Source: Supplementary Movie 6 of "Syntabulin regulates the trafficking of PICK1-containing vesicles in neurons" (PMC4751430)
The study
PICK1 is a peripheral membrane protein with a PDZ and a BAR domain, linked to vesicle traffic. Syntabulin is an adaptor with a kinesin-binding domain, a central syntaxin-binding domain (SBD) and a C-terminal mitochondrion-binding domain. The authors express tagged full-length or partial proteins in COS7 cells and neurons and film them live, to ask whether and how syntabulin affects PICK1.

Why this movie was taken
It tests a partial syntabulin, the SBD alone (residues 203-350), without the kinesin-binding and mitochondrion-binding domains. COS7 cells express RFP-PICK1 (red) and GFP-syntabulin-SBD (green); in the merged image, overlap of the two colours appears yellow. No drug treatment is mentioned. Single merged panel, live fluorescence microscopy with a 60x objective, one day after transfection, one frame every 2 s for 2 min (61 frames). No clock or scale bar is visible in the frames supplied.

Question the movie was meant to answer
When PICK1 is expressed with only the SBD of syntabulin, how are the two signals distributed in the cell, and what, if anything, do the labelled structures do over 2 min?

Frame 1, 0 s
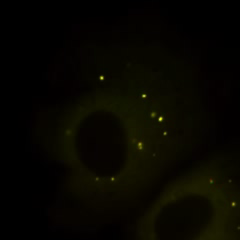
Two COS7 cells hold RFP-PICK1 and the GFP-tagged syntaxin-binding domain (SBD) of syntabulin in the same small set of cytoplasmic puncta, so this fragment probably suffices for the two proteins to gather together. PICK1 is a dimer whose crescent-shaped BAR domains bind curved membrane while its PDZ domains hold partner proteins. In HEK293T cells PICK1 alone can stay diffuse, and it forms clusters with a membrane partner when its BAR domain can bind lipid [PMC3018362], so the puncta need not be PICK1's default state. Full-length syntabulin is known to link vesicles to the kinesin-1 heavy chain KIF5B [PMC10287671], which walks toward microtubule plus ends, usually at the cell periphery. The SBD lacks the kinesin-binding domain, so the experiment asks whether it can still join PICK1 and whether the shared structures travel without that motor link.

At the start, about a dozen compact puncta lie scattered through the more fully visible cell, some against the nucleus and others well out in the cytoplasm, with no single perinuclear cluster. Both proteins also leave a weak diffuse cytosolic pool, while the nuclei are nearly empty. One punctum in the neighbouring cell has slightly separated signals, which could mean movement between exposures or two adjacent structures. The puncta may be vesicles or protein assemblies; overlap at this resolution proves neither membrane identity nor direct binding, and one frame cannot show motility.

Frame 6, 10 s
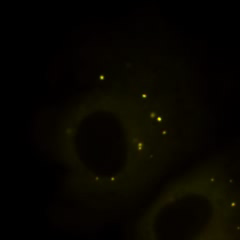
Over these 10 s the shared PICK1-SBD puncta jostle locally, and none makes a sustained run. The brightest one drifts slightly toward its dimmer neighbour, a faint one shifts by about its own width, and the touching pair and the puncta beside the nucleus barely move. Kinesin-1 typically walks at about 0.5-1 µm/s, so a continuous run would have covered several micrometres, a good part of a nuclear width. The behaviour fits confined diffusion or loose tethering, as expected if the SBD supplies no motor link, but 10 s is too short to exclude occasional transport.

The split punctum in the neighbouring cell wanders back and forth. Its PICK1 and SBD signals change their relative direction from frame to frame, then coincide by 10 s. This favours one mobile structure carrying both proteins, displaced between the two colour exposures, over two fixed neighbours. The proteins therefore probably stay together as it moves.

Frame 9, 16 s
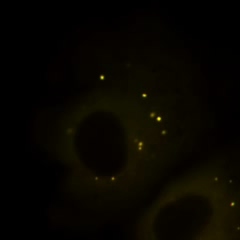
The split PICK1-SBD punctum of the neighbouring cell now travels outward, away from the nucleus, while the others stay confined. From its place well out in the cytoplasm it shifts by about one and a half widths in 6 s, mostly in the first 2 s, then takes smaller steps and bends its path, narrowing the distance to a dim, nearly still punctum ahead of it. That is slower and less even than typical kinesin-1 transport, so loosely tethered diffusion or drag by moving cytoplasm or membrane is more likely. A brief pull by a motor recruited some other way remains possible. Its two signals separate slightly at 14 s and realign by 16 s, again as expected if both proteins ride on one moving structure imaged in sequence.

In the first cell, the touching pair beside the nucleus opens a slightly clearer gap, so these are probably two neighbouring structures that have not fused. A faint punctum nearby almost disappears, more likely by leaving the focal plane than by disassembling. The rest barely move, which extends the evidence for confinement.

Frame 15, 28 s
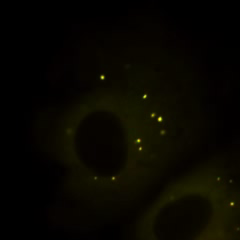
One PICK1-SBD punctum beside the nucleus breaks from its local jitter and steps away from its partner, supporting the earlier reading of the touching pair as two separate structures. The upper member stays put until 20 s. At 22 s its PICK1 signal lies ahead of its SBD signal along the coming path, and by 24 s the two largely coincide farther from the partner, which hardly moves. Sequential exposure of one moving structure explains this better than the proteins parting.

It then edges toward the nucleus and slows, reaching the faint punctum there by 28 s. They now overlap, but contact or fusion is unproven. The net shift is about one punctum width, mostly within about 4 s. Release from a tether, drag by a moving organelle or a brief motor pull could each cause it, but it is no sustained run.

In the neighbouring cell, the initially split punctum keeps creeping outward by more than its own width until 24 s, then stalls; this is several times slower than typical kinesin-1, so slow drag or a weakly held tether is likelier than motor stepping. That cell's brightest punctum stays near its place, but its two signals separate at 22-26 s, PICK1 on one side, and largely realign by 28 s, as expected if it jitters between exposures.

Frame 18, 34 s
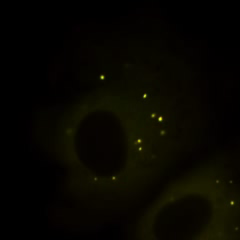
The PICK1-SBD puncta remain confined, and two shifts in the neighbouring cell show both proteins moving as a unit. Its brightest punctum hops about half its width by 30 s, then slips partly back. At 30 s its PICK1 signal leads the SBD signal along the hop, and the two largely realign afterwards. The initially split punctum, now dim and compact, drifts toward the nucleus by about its own width over 6 s, again with PICK1 on the leading side until they coincide at 34 s. The consistent lead suggests PICK1 is imaged second, supporting one moving structure over separating proteins.

That inward drift is far slower than typical kinesin-1, runs against its usual outward direction, and undoes part of this punctum's earlier outward creep. Tethered diffusion or drag probably explains it, though a brief dynein pull is possible.

In the first cell, the punctum that met a faint neighbour beside the nucleus moves slightly off it, and both remain visible. Their overlap was thus probably a passing encounter, not fusion.

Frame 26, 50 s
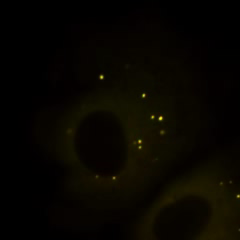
One shared PICK1-SBD punctum, the brightest in the neighbouring cell, now makes the fastest directed move so far, heading away from the nucleus. It lingers until about 40 s, covers roughly two widths by 44 s, then slows, ending nearly three widths away at 50 s, at the very edge of the imaged field. If the nucleus is of typical size, the fast phase approaches 0.5 µm/s, within kinesin's range. The SBD lacks the kinesin-binding domain, so a motor recruited through PICK1 or the membrane itself, or drag by a moving organelle, could explain the burst. This tempers the earlier picture of slow, local motion, though one burst does not identify a motor.

At 42 s its PICK1 signal lies clearly ahead of SBD along the path, and they rejoin by 44 s. A faint punctum at the first nucleus's lower edge does the same at 36 s during a hop toward the nuclear edge, strengthening the case for sequential imaging of one structure. Most others stay confined, although the initially split punctum in the neighbouring cell resumes its outward creep toward its dim neighbour.

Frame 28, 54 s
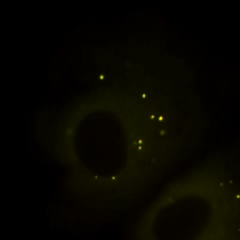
The burst in the neighbouring cell has ended: its brightest PICK1-SBD punctum now stays almost in place at the edge of the imaged field, so the move was a brief episode rather than sustained transport. Whatever pulled or released it, the structure is confined again.

The clearest motion is now in the first cell, where a very faint punctum between the nucleus and the neighbouring cell steps by more than its own width, roughly toward the nuclear side, by 52 s, then goes partly back by 54 s. At 50 s its PICK1 signal already lies ahead of SBD along that path, and the two coincide afterwards, again fitting one moving structure imaged in sequence. The quick reversal suits tethered diffusion better than a processive motor, although opposing motors or a moving membrane could also do this. It dims as well, perhaps by leaving focus.

Beside the nucleus, the pair's lower member edges slightly farther from its partner, again arguing against fusion. The other puncta barely move.

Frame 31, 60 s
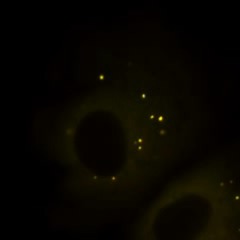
The shared PICK1-SBD puncta are back to confined, local motion halfway through the movie, with no new directed run. Beside the first nucleus, the pair's upper member steps a fraction of its width away from its partner by 56 s, then makes only smaller sideways shifts. Its PICK1 signal already lies ahead of SBD along that step at 54 s, then points toward the nucleus just before a slight shift that way. The proteins therefore still seem to travel on one structure, and the widening gap again argues against fusion.

In the neighbouring cell, the punctum that made the burst slips less than its width back toward the nucleus after 56 s. A structure loosely tethered, or carried by moving membrane, could do this; opposing motors could too. One faint punctum below the first nucleus creeps slowly along the nuclear edge, and the very faint one nearer the neighbouring cell sharpens at 56 s then nearly vanishes, as expected if it crosses the focal plane.

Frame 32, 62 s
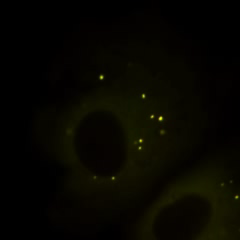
The PICK1-SBD puncta stay confined over these 2 s, with no new run, meeting or fusion. The upper member of the pair beside the first nucleus shifts by a small fraction of its width away from the nucleus. Its PICK1 signal already lay on that side at 60 s and the two signals nearly coincide now, so both proteins still appear to ride on one structure. This shift reverses its slight move toward the nucleus a few seconds earlier, which suits jitter around a tether better than processive motor stepping, and its partner barely moves.

In the neighbouring cell, the punctum that made the burst slips a little further back, again by less than its width. The diffuse PICK1 signal looks weaker in both cells at once, but so abrupt and shared a change is more likely image processing than protein leaving the cytosol.

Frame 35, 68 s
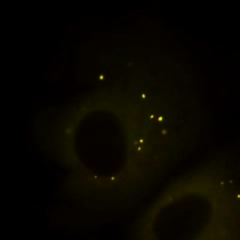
The PICK1-SBD puncta still make only short, intermittent shifts, and the clearest one again shows both proteins travelling as a unit. The blurred punctum on the far side of the first cell's brightest one, away from that punctum's dim neighbour, stays put until 64 s; at 66 s its PICK1 signal lies ahead of SBD, away from the nucleus, and by 68 s they coincide less than a width along that path. This again fits one structure imaged in sequence.

In the neighbouring cell, the punctum that made the burst reverses its backward slip and edges outward by about half its width, while the initially split one also shifts slightly away from the nucleus. Both moves are slower than typical kinesin-1 runs, so loose tethering or moving membrane remains likelier, though brief motor pulls are possible.

The pair beside the first nucleus separates slightly more, without fusing. The diffuse PICK1 signal strengthens again in both cells, supporting an imaging cause for its earlier dip.

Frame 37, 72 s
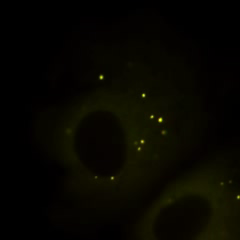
The PICK1-SBD puncta still only jitter, but the upper member of the pair beside the first nucleus takes a small, quick step away from the nucleus. At 70 s its SBD signal has moved only a little, while its PICK1 signal lies ahead; by 72 s both coincide where PICK1 already was. This fits one structure caught in mid-step and then halting at its new place, as a slipping tether or shifting membrane would allow, rather than continuous kinesin transport. The lower partner barely follows, so the two remain separate.

At the first nucleus's lower edge, one punctum breaks the simple lead pattern: at 70 s PICK1 lies opposite the small net shift. A back-and-forth movement between exposures could cause this, so signal order alone does not predict lasting direction. The brightest punctum also moves by a fraction of its width.

In the neighbouring cell, several puncta shift slightly the same way while the first cell's isolated punctum stays fixed, so moving cytoplasm or membrane may carry them together.

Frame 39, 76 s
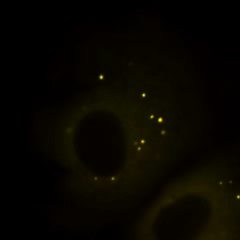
The PICK1-SBD puncta remain confined, with no run or fusion, and the clearest shifts are at the first nucleus's lower edge. The two puncta there both move slightly away from the nucleus, by less than a width each, while spreading a little apart. A shared outward component could come from moving membrane or cytoplasm along that edge, but the spreading means they are not carried rigidly together.

The blurred punctum near the first cell's brightest one had its PICK1 signal on the nuclear side at 72 s; by 74 s the two signals coincide slightly that way, again fitting one structure imaged in sequence. This partly undoes its earlier outward step, as a loose tether would allow.

In the neighbouring cell, one of the two dim puncta draws away from its partner by a fraction of its width, so its earlier approach led to no lasting association. The punctum that made the burst stays almost in place.

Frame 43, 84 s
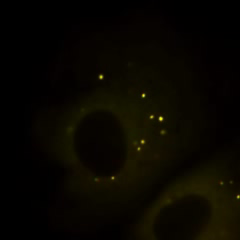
The PICK1-SBD puncta stay confined, with no run or fusion, and the main shifts are independent of one another. The brightest punctum holds until 80 s, then steps a fraction of its width away from the blurred punctum by 82 s and stays there, while its dim neighbour hardly moves. At the first nucleus's lower edge, one punctum edges farther outward while the other slips slightly back toward the nucleus. Their earlier shared outward drift therefore did not persist, so independent loose tethers explain these two better than common membrane drag.

A very faint punctum on the far side of that nucleus slides about its own width along the nuclear edge by 80 s, then partly returns. In the neighbouring cell, a dim punctum makes a small excursion that peaks at 80 s and reverses by 82 s; its PICK1 signal already lies ahead at 78 s. Such reversals fit tethered diffusion of one structure carrying both proteins, though brief opposing motor pulls are possible.

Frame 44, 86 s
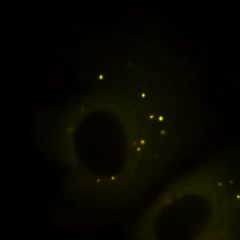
The shared PICK1-SBD puncta remain confined, but two dim ones each take a quick step of less than a width while their nearest neighbours hardly move. At the first nucleus's lower edge, the dimmer punctum shifts along the edge toward its companion, partly closing the gap between them. Its PICK1 signal already lay on that side of SBD at 84 s, and the two largely coincide now, again fitting one structure imaged in sequence.

In the neighbouring cell, the dim punctum nearer the nucleus moves inward, away from its partner. PICK1 lay roughly ahead of it at 84 s but now points partly back, so the structure may already be reversing. The companions' stillness argues against shared flow and favours independent loose tethering; a brief motor pull is possible, but single steps cannot distinguish these. The pair beside the first nucleus stays separate, and the punctum that made the burst is still.

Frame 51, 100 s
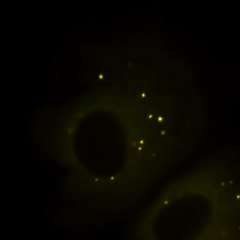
The PICK1-SBD puncta remain confined, and several earlier shifts now reverse, as loose tethering predicts. Beside the first nucleus, the pair closes part of its gap, mainly because the lower punctum edges toward its partner by about half its width. The two stay distinct, so their earlier separation was not lasting and there is still no sign of fusion. At that nucleus's lower edge, the dimmer punctum moves back away from its companion. In the neighbouring cell, the dim punctum nearer the nucleus returns toward its partner by roughly its own width, mostly by 92 s, then nearly stops. Its signals split at 90 s and rejoin by 92 s, again fitting one moving structure.

A broad, dim spot on the neighbouring nucleus's edge drifts slightly along it and becomes a compact punctum holding both proteins by 100 s. Two faint puncta in the first cell also sharpen, so movement into focus, or a small focus drift, is likelier than new assembly.

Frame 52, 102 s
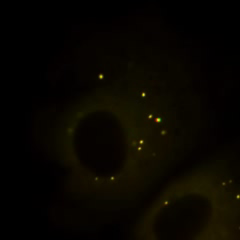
The brightest PICK1-SBD punctum of the first cell, almost still since its small step at 82 s, now starts a fast shift toward its dimmer neighbour and the nucleus. Its SBD signal has moved only slightly, while PICK1 lies well ahead, roughly half a punctum width or more from the 100 s position. If PICK1 is imaged second, as most earlier splits suggest, one structure was caught moving between exposures; true separation of the proteins is not excluded until they realign. Release from a tether or drag by a moving organelle could explain the jump. A brief dynein pull is also possible, since an inward heading runs against kinesin-1's usual direction.

The dim neighbour and the punctum on the other side barely move, so flow shared across this area is unlikely. The pair beside the nucleus stays separate, and the two dim puncta in the neighbouring cell close slightly on each other, within their usual jitter.

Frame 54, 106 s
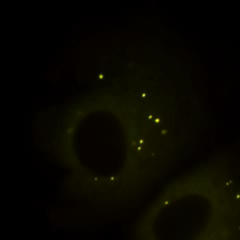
The brightest PICK1-SBD punctum in the first cell finishes its jump and springs back, so the shift begun at 102 s was an excursion, not the start of a run. By 104 s its SBD signal has moved about half a width or more closer to the dim neighbour, while PICK1 now lies on the opposite side, pointing back along the path. By 106 s both coincide partway back. One structure imaged in sequence explains the swapped order, and the rebound favours an elastic tether or a wobbling membrane over sustained dynein transport, though opposing motors could do this.

In the neighbouring cell, the dim punctum nearer the nucleus moves about its own width outward in two similar steps, roughly halving the gap to its nearly still partner. This is slower than typical kinesin-1 and resembles its earlier approaches; the two remain distinct. The diffuse PICK1 signal weakens in both cells together, again probably an imaging effect.

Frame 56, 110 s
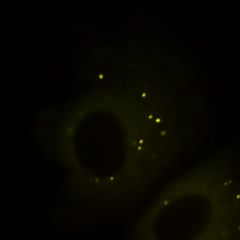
The PICK1-SBD puncta keep reversing rather than travelling, which further supports loose tethering. In the neighbouring cell, the dim punctum nearer the nucleus steps back from its partner by 108 s, undoing part of its recent approach, then pauses. Its PICK1 signal lies on the partner's side of SBD at 110 s, so it may already be turning back. The first cell's brightest punctum continues its recoil by a fraction of its width, away from its nearly still dim neighbour, as an elastic tether would allow.

The blurred punctum on its other side holds until 108 s, then shifts toward the nucleus by less than its width, with PICK1 ahead of SBD along that path. This again fits one structure caught moving between exposures, though only realignment would confirm it. Diffusion or membrane drag could suffice; a brief dynein pull remains possible. A very faint punctum nearby fades by 110 s, probably leaving focus. The pair beside the nucleus stays separate.

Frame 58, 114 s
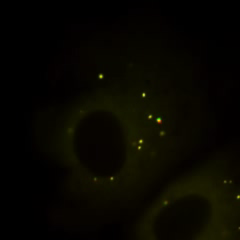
The PICK1-SBD puncta still jitter without a run or fusion, and three of them now support the view that the two proteins share one structure. The blurred punctum near the first cell's brightest one had PICK1 ahead of SBD at 110 s; by 112 s the signals coincide slightly nearer the nucleus, the realignment that was needed. At that nucleus's lower edge, the dimmer punctum shows PICK1 ahead at 112 s, then both signals meet there at 114 s, about half a width or more farther from its still companion.

In the neighbouring cell, the dim punctum nearer the nucleus does turn back toward its partner by 112 s, but PICK1 already points away and by 114 s the gap widens again. Such quick reversals fit loose tethering better than processive transport.

The brightest punctum stays put until 112 s. At 114 s its SBD has moved slightly from its dim neighbour, while PICK1 lies toward the blurred punctum, so another jump is probably under way, whether from membrane motion, tether release or a motor pull.

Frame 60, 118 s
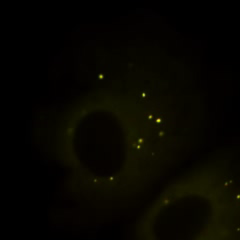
The jump that seemed to be starting in the first cell's brightest PICK1-SBD punctum comes to nothing, so it was another brief excursion. At 116 s both proteins coincide between their separated 114 s positions, and by 118 s they lie slightly closer to the dim neighbour. This rejoining fits one structure imaged in sequence, held by a loose tether or wobbling membrane; a brief motor pull is possible, but no run follows.

At that nucleus's lower edge, the dimmer punctum's signals split by roughly its width at 116 s, with PICK1 toward its still companion, then rejoin by 118 s back beside the SBD position. It apparently darted out and back, so a PICK1 lead again does not predict lasting motion.

In the neighbouring cell, the dim punctum nearer the nucleus swings sideways by about its width, leaving the gap to its partner nearly unchanged, so the two look neither fused nor rigidly linked. A faint punctum in the first cell sharpens, probably by entering focus.

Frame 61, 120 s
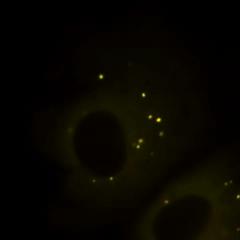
The PICK1-SBD puncta end the movie much as they began, scattered and mostly jittering locally, each still holding both proteins. In these last 2 s, the dimmer punctum at the first nucleus's lower edge shifts about half its width away from its nearly still companion, within its earlier back-and-forth range. The brightest punctum moves by a small fraction of its width, and the pair beside the nucleus stays separate. The spot on the neighbouring nucleus's edge sharpens, probably by entering focus, with PICK1 slightly offset away from the nucleus; no later frame can test whether the signals realign.

Over 2 min, the SBD thus shares structures with PICK1, and none makes a sustained run. Two puncta in the neighbouring cell are the exceptions to confinement: one made a brief outward burst, and the initially split one ends about five widths from where it began, after slow, often reversing drift. This fits a fragment that can join PICK1 yet lacks kinesin coupling, with loose tethering probably confining most puncta. This movie alone proves neither direct binding nor that the missing domains cause the confinement; that needs matched cells with full-length syntabulin and with PICK1 alone.

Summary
PICK1 binds curved membrane and partner proteins, and syntabulin normally links cargo to kinesin-1. Here PICK1 meets only syntabulin's SBD, yet both proteins share scattered puncta throughout, above a weak cytosolic pool and nearly empty nuclei. Most puncta jitter and reverse. Beside the first nucleus, a touching pair (0 s) separates at 20-24 s, stays apart, and partly closes again by 100 s without fusing. In the neighbouring cell, the brightest punctum moves two to three widths outward between about 40 and 50 s, then stops at the edge of the imaged field. The initially split punctum there drifts slowly outward, mostly in the first 24 s, and with many reversals ends about five widths away, close to a still partner. The first cell's brightest punctum jumps at 102 s and recoils by 106 s. The signals separate briefly during such moves and usually rejoin, so one structure probably carries both proteins and is exposed sequentially. Loose tethering, moving membrane or brief motor pulls could explain the motion.

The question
PICK1 and the SBD colocalise in dispersed puncta, with no single perinuclear cluster, and the pattern is largely preserved over 2 min (0, 50, 72, 102 and 120 s). The distribution is answered clearly for these two cells, although overlap proves neither direct binding nor vesicle identity. Most puncta move only locally, with one short outward burst (about 40-50 s), one slow net drift (0 to 120 s) and reversing excursions (102-106 s), but no sustained run. In the study's companion movie with full-length syntabulin, PICK1 also gathers in a bright cluster beside the nucleus, and roughly 30% of tracked puncta shift by two widths or more within some 10 s, against 2 of about 15 here. That fits loss of the kinesin link. But it compares one field each, with different expression levels and crowding, and PICK1 alone is not shown in COS7 cells, so this movie cannot show that the SBD causes the puncta or which missing domain limits their motion.

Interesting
1. The SBD is nearly absent from nuclei, although the GFP fusion, at roughly 43 kDa by its length, is near the size that can leak through nuclear pores. PICK1 complexes may hold it in the cytoplasm. Confidence is low to moderate, since display settings can hide weak signal. Test: compare nuclear GFP with and without PICK1, and with binding mutants.

2. Puncta differ in mobility: the first cell's isolated one barely moves, whereas two in the neighbouring cell end about five and about three widths away (0 versus 120 s). They may sit on different membranes or tethers. The difference is clear, its cause uncertain. Test: track many puncta with endosome, Golgi and microtubule markers, with and without nocodazole.

3. Neighbouring puncta meet or touch yet stay distinct (the nuclear pair, 0 to 120 s), suggesting membrane-bound or solid-like structures rather than readily fusing liquid droplets. Confidence is low, because depth is unresolved. Test: photobleaching recovery, 1,6-hexanediol as a supporting check, and correlative electron microscopy.

